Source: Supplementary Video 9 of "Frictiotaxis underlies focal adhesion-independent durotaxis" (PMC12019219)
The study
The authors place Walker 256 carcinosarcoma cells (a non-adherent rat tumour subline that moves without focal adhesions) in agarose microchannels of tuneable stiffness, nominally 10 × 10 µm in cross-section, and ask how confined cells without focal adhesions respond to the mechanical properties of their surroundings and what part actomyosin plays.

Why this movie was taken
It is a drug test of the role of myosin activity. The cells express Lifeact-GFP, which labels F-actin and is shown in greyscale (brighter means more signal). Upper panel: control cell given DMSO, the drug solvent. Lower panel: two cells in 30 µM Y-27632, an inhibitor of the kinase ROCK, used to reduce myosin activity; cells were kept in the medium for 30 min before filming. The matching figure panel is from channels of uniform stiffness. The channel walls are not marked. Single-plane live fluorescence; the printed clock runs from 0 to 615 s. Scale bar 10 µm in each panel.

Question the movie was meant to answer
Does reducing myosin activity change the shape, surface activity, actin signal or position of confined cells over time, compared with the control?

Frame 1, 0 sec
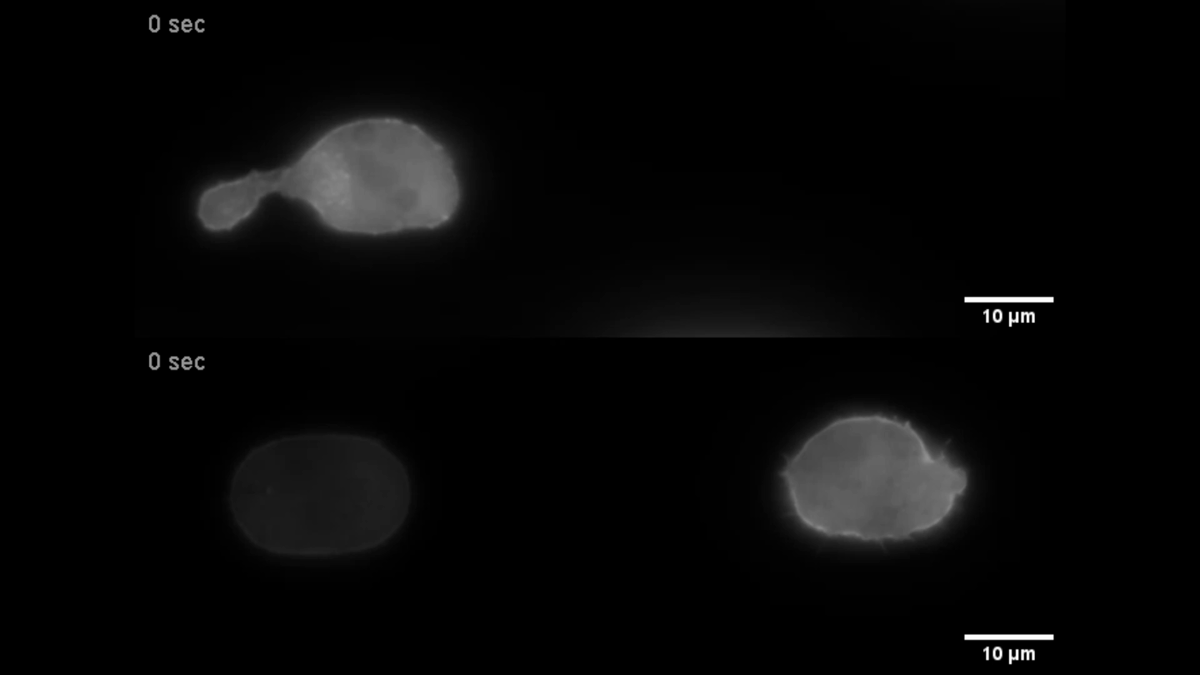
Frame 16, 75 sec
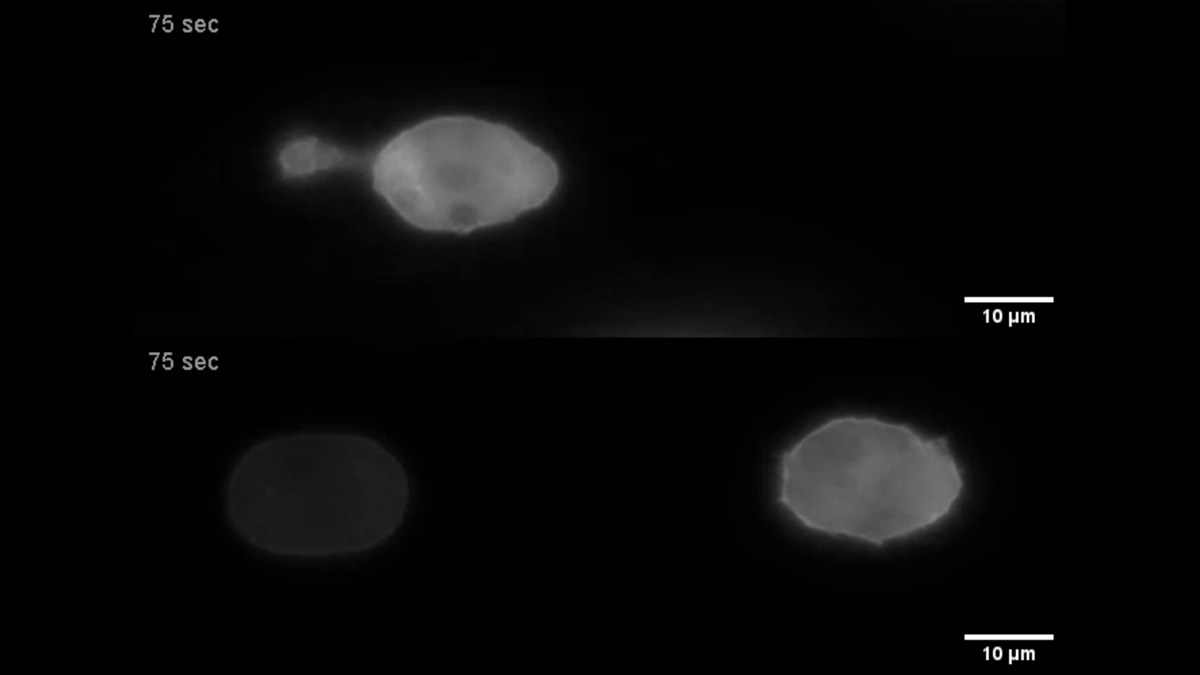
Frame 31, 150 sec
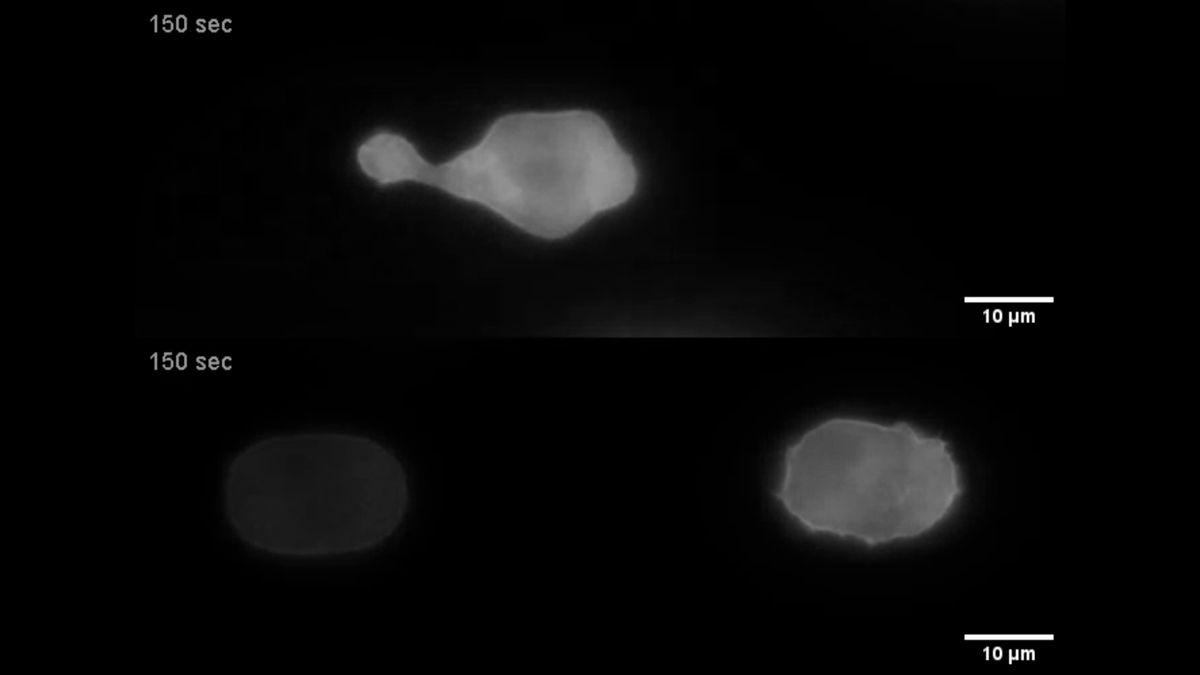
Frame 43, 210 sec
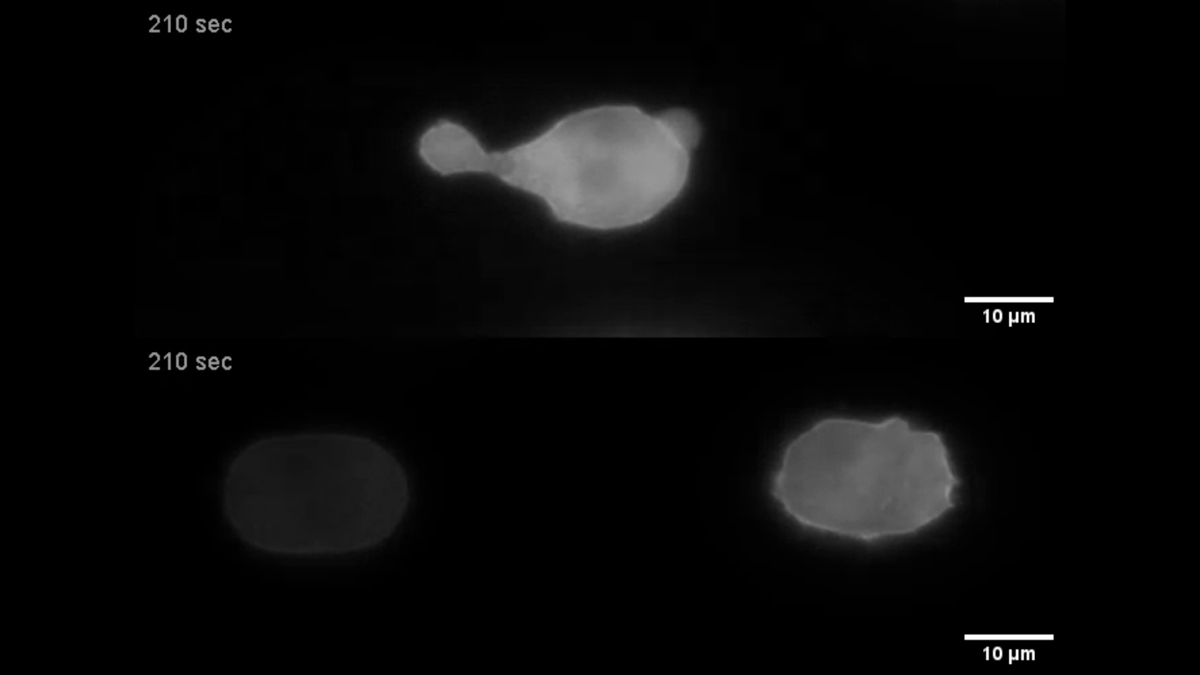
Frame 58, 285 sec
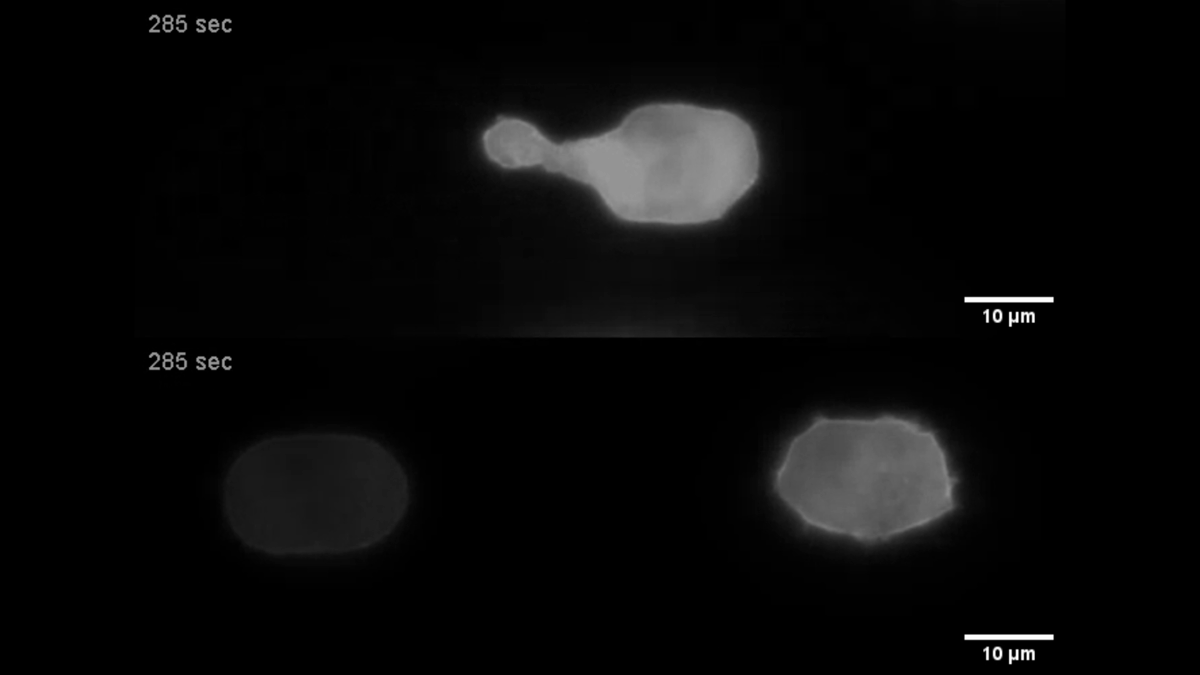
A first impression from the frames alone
A dark spot appears where a cleft between two lobes closes, then stays fixed in the channel while the cell passes. In the frames, an outline notch separates the flank lobe from the new front lobe at 30-45 s. By 60 s the notch has gone and a dark round spot lies at about the same channel position. It stays there, within roughly a micrometre, to about 120 s while the front moves several micrometres past. Notes 1-3 treat the flank lobe and the 'vacuole' separately. The match in place and time suggests three possibilities (inference): merging blebs trap a pocket of channel fluid against the wall; the merging blebs internalise fluid as a vacuole held by wall-coupled cortex; or a fixed bump in the agarose is being flowed around. The dark spot near the neck at 180-210 s could be the same object. A bleb-merger uptake route or a wall-held pocket would be unusual, and the spot is also a natural marker of slip between cell and wall.

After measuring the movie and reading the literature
Moving cell flows around a fixed dark spot
As one confined cancer cell slid along its channel, a round dark spot about 3 µm wide stayed put while the cell closed around it and then left it behind, more likely a small non-fluorescent object or bump in the channel than fluid taken up by the cell, though the movie cannot prove which.

The decisive test, whether the spot is solid or fluid, cannot be made from these files. Everything below rests on one event in one cell.

The first reader's observation is right. In the control cell, a notch separates the lower flank lobe from the new front lobe at 30-45 s. As it closes, a round dark spot about 3 µm wide stays at that place. It is ringed by cell at 75-105 s, reaches the edge at 120 s and is outside the cell by 135 s. During 60-120 s its centre varies along the channel by 0.33 µm (at most about 1 µm by a second method) while the cell body moves 5.8 µm. It is the most persistently dark fixed place in the movie, never above 0.80 of its surroundings. It is not the dark patch near the neck at 180-210 s, about 7 µm away.

Of the first reader's three possibilities, the evidence leans to the dullest: a fixed, non-fluorescent feature of the channel, such as debris or an agarose bump. A vacuole should travel with the cell; this spot is left behind. Only 1 of 4 front clefts left a spot, which speaks against fluid trapping as a general result of bleb merger here. The lower front also stalled at the spot's left side from 0 to 45 s.

Several measurements cut the other way. A second stall, on the upper flank from 300 s, meets the same criterion without a reported spot, so stalling does not prove an obstacle. The flank just ahead of the spot hardly moved relative to the channel, so a fold held by that cortex could also have stood still. Cell signal lies between the spot and the wall at 75-105 s, so a simple side-wall bump in this plane does not fit. Nothing is visible there before or after the cell. A wall-held fluid pocket therefore remains a real rival. Dust in the optics is unlikely, because modest dimming cannot make the deep notch.

The spot is already in print without comment: the projection in Fig. 5d shows a dark hole at the matching place, just inside the lower wall line. Text passages read do not mention it, and Supplementary Fig. 7 shows other cells. Video 8 has no comparable spot; Videos 6 and 7 could not be read.

Folds at bleb bases are known in Walker cells, and amoeboid cells following channel relief is known. What is seen is a fixed landmark past which one cell slid; its cause is inferred. The lobe-and-notch shape at 30-60 s may partly reflect an obstacle.

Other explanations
1. Pocket of channel fluid trapped between two merging lobes and held by wall-stationary cortex (~22%). For: follows a real cleft; the flank just ahead of A is nearly stationary in the channel; a front flank can stall without any visible obstacle; it opens at the rear as such a pocket should. Against: stays round and about the same size for 60 s; 3 of 4 clefts left none.
2. Vacuole internalised by bleb merger (~6%). For: other dark round bodies exist at 0-15 s near (408,200) and (364,132). Against: does not move with the cytoplasm, reaches the edge and is left behind.
3. Dust or shading in the optics (~4%). For: camera and channel frames coincide; weaker marks near (408,200) and (505,165) seem to stay put, though not unusual in contrast. Against: 20-30% dimming cannot make the deep 30-45 s notch (34 grey at (463,220) at 30 s against about 100 inside).
4. Nucleus or chance organelle (~3%). Against: the nucleus is separate and moves forward.

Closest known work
PMC12019219 (source, opened): same cell, same hole visible in Fig. 5d, unremarked. This is the nearest.
PMC13213987 (opened, passages): sub-bleb invaginations at the bleb base, also in Walker 256, without endocytosis. Same: inward fold at a bleb base. Differs: membrane-marker structure transient with bleb growth; passages read do not describe a 3 µm pocket fixed to a channel wall.
PMC9614430 (review, opened, passages): adhesion-poor confined cells follow channel topography (describing Reversat 2020). Same: cell conforming to wall relief. Differs: designed wavy walls, no enclosed dark spot.
PMC3009604 (title/abstract only): bleb-associated macropinocytosis in endothelial cells. Differs: other cells, no channel confinement in the abstract.
PMC9944300 (abstract only): inverse blebs and giant vacuoles; pressure-driven in endothelium.
Left as new: only the unproven possibility of a wall-held fluid pocket.

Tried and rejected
Front stall as proof of an obstacle: a second stall meets the same criterion on the upper flank from 300 s, so the stall is only weak support. Linking A to the 180-210 s neck spot: about 7 µm apart. Counting images in which surroundings are covered but the disc is not: A is not exceptional at its centre (1 image; up to 4 within about 1 µm), so not used. Further fixed spots as a field of wall defects: contrast weak, 3-21% of positions are as dark or darker, so not claimed. Local-minimum tracker in a check jumped to the cell edge at 60 and 120 s; replaced by the centroid in a check. Fixed-spot test on Videos 6 and 7 contaminated by edges.

